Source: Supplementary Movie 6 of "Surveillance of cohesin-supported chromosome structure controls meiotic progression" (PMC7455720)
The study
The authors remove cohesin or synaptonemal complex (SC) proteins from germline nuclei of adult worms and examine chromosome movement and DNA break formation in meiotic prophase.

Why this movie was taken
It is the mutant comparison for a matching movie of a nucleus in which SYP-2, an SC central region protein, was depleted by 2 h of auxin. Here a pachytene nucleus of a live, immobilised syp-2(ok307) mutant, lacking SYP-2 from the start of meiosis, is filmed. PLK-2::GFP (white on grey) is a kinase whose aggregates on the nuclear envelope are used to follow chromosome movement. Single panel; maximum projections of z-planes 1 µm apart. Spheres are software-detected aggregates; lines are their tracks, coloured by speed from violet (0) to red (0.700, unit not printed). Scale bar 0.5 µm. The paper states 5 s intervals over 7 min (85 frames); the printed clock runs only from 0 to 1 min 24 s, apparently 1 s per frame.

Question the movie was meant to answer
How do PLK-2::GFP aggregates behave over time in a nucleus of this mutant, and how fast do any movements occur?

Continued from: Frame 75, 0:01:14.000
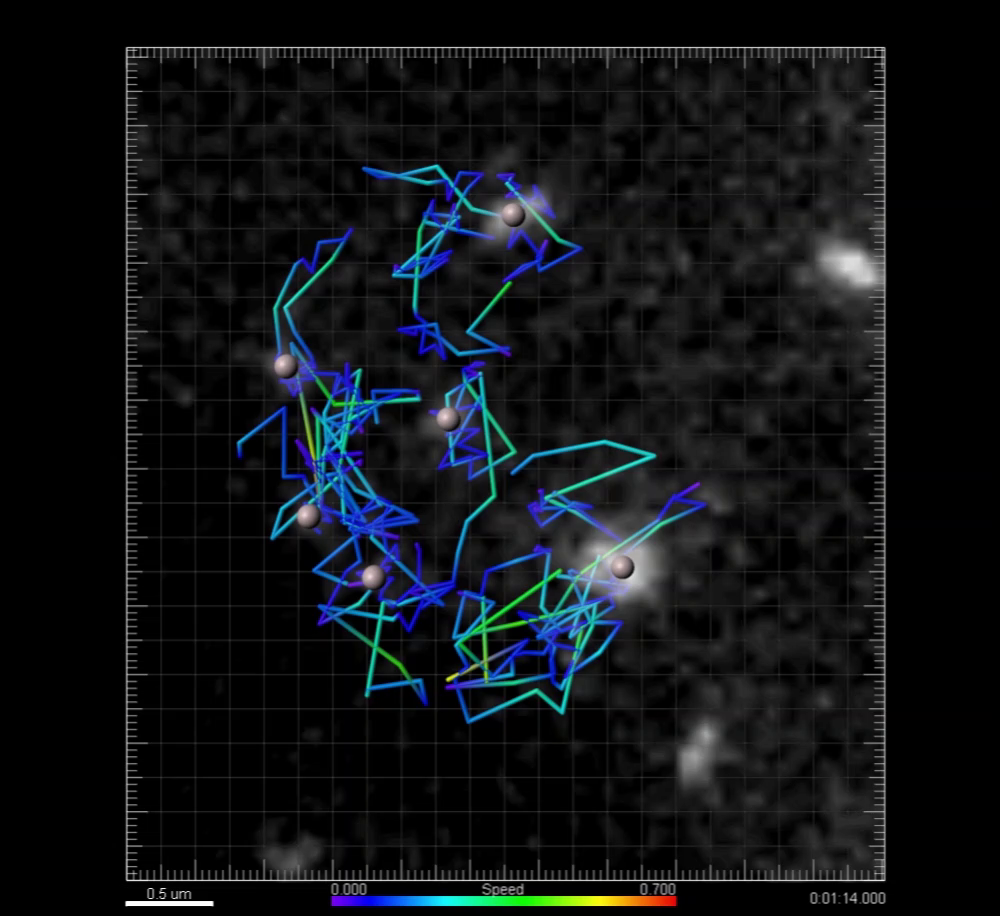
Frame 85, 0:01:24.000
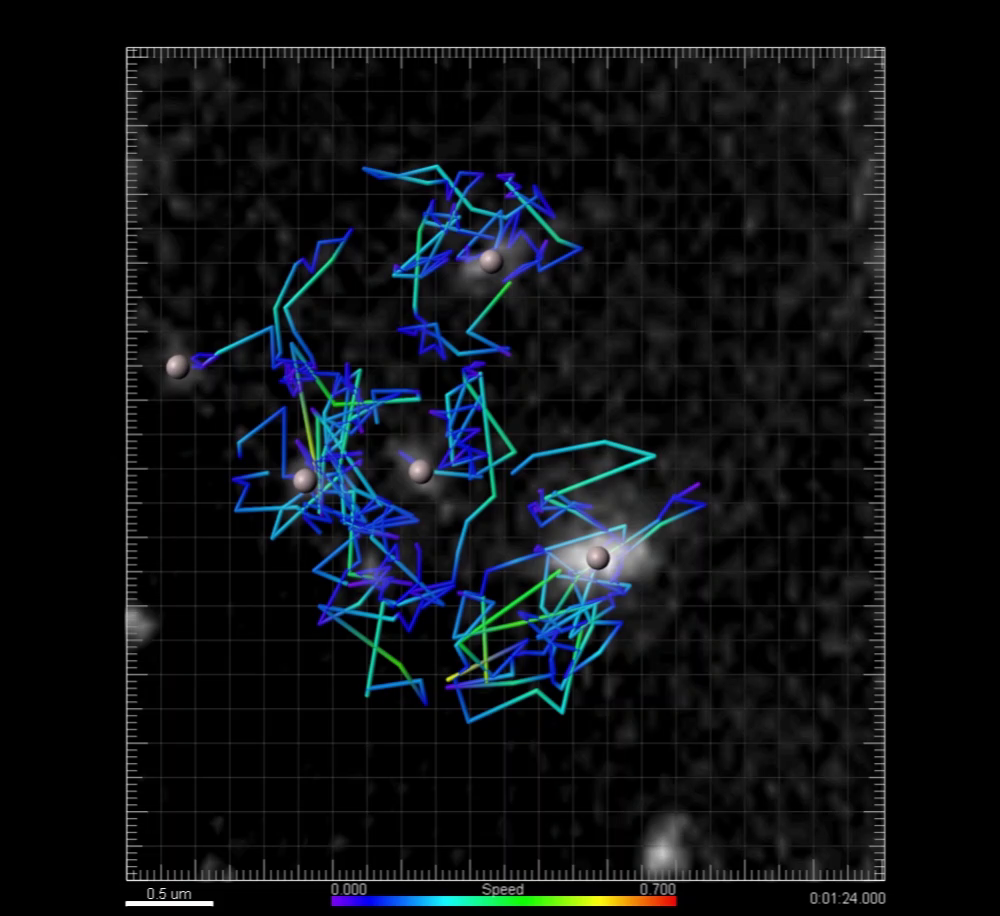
The movement machinery is still working at the end of the recording, with attachments changing place until the last frames. The intense cluster swings about 0.45 µm out and back (up to about 0.10 µm/s at 5 s per frame). Its PLK-2 spreads into a broad, lumpy patch, condenses as it slows, then elongates again, as expected if several pairing centres are pulled unequally, though blur could add to this. While it rests, the faint aggregate's track ends, and the weak neighbour is linked by a 0.47 µm jump to a spot between the faint one's last place and the central aggregate; either could be its source. The central aggregate then jumps 0.35 µm toward that spot, to about 0.6 µm from it. One far-pair member pauses, then jumps 0.35 µm out and mostly back, so these pulls are separate.

The other member is tracked about 0.55 µm outward, but onto dim PLK-2, so I treat that link and the final 1.9 µm gap cautiously.

Over the whole movie this nucleus shows bursts, pauses and reversals, consistent with active chromosome movement without SYP-2. The movement does not stop, but it weakens: in the three aggregates followed throughout, the typical step falls from about 0.17 µm in the first quarter to 0.10 µm in the last. Doubtful early links, light exposure or mounting could contribute, so I would not call this normal shutdown. Whether movement exceeds that of a normal nucleus needs a control.

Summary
Pairing centres load PLK-2 and connect through SUN-1/ZYG-12 to cytoplasmic dynein, which in other work moves chromosome ends along the nuclear envelope. Normally SC assembly holds partners together and movement declines. This nucleus, without SYP-2, kept PLK-2 aggregates moving throughout. Synapsis failure is known to keep PLK-2 at chromosome ends and sustain their movement (PMC3591285). Times are printed clock; the stated interval makes each second 5 s.

Four aggregates were detected at 0:00, and within 3 s they moved in different directions. Through 0:13 the bright group gathered and dispersed, and by 0:19 two aggregates that had travelled together were pulled apart. A calm spell near 0:25 gave way to renewed bursts by 0:30. Aggregates apparently joined the main cluster around 0:38 and left by 0:42. The cluster ran about 1 µm before 1:03, partly returned by 1:14 and was still swinging at 1:24, although steps were generally smaller by then.

Contacts formed but did not visibly last. Dynein pulling against elastic chromosomes probably explains the bursts and reversals, but neither was imaged.

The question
PLK-2::GFP aggregates in this mutant nucleus stay mobile to the end, moving in bursts with pauses, reversals, temporary gatherings and separations. At 5 s per frame the typical step is about 0.14 µm (0.03 µm/s), and about a third exceed 0.2 µm. Clearer jumps run at about 0.05–0.12 µm/s; links at 0.13–0.15 µm/s are less certain. SUN-1 aggregates in the same mutant were reported mostly at 0.015–0.14 µm/s in the later part of its extended transition zone, and killed worms gave an apparent 0–0.04 µm/s (PMC2991264). The jumps therefore count as active movement, while many small steps may not. In the three aggregates followed throughout, the typical step falls from 0.17 µm in the first quarter to 0.10 µm in the last; tracking doubts, light exposure or mounting could contribute. The printed colours roughly match 1 s per frame, so they would overstate speed fivefold.

The movie answers behaviour clearly for one nucleus, in the frames to 0:13, 0:19, 0:42, 0:52–1:03 and 1:24, where divergent motions exclude simple drift. It answers speed only partly: projection and 5 s sampling miss motion, while blur, faint signal and doubtful links add error. The matching SYP-2-depleted nucleus also moves to the end, with smaller typical steps (about 0.10 µm), but one nucleus of each cannot establish a difference. Whether movement exceeds wild type is not shown here.

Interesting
First, one aggregate stays far more intense than the others and repeatedly becomes lumpy or stretched. It probably gathers several pairing centres, as large SUN-1 patches are thought to do (PMC2991264), though one could carry extra PLK-2 (moderate confidence). Co-imaging HIM-8 and the ZIM proteins, or FISH on fixed nuclei, would count them.

Second, the main cluster moves far but its positions stay within roughly 1.9 µm of each other, and the far pair also remains on its own side. Chromosome tethering or envelope organisation may limit excursions (moderate confidence, because projection hides depth). Three-dimensional tracking and displacement analysis, with dynein or cohesin depleted, would test this.

Third, separate aggregates meet and part without lasting fusion. This need not reflect missing SC: in wild-type early prophase most coalescences also last under a minute, and early in the syp-2 mutant's transition zone they tended to last longer (PMC2991264). They may be non-homologous contacts: in other work, pairing centres can pair locally without SC, so an aggregate might already hold a homologue pair. Separation is well supported, especially at 0:19, where PLK-2 moves to both new sites, but chromosome identity is unknown. Two-colour labelling of individual pairing centres, comparing contact lifetimes for matched and unmatched ends, would test this.

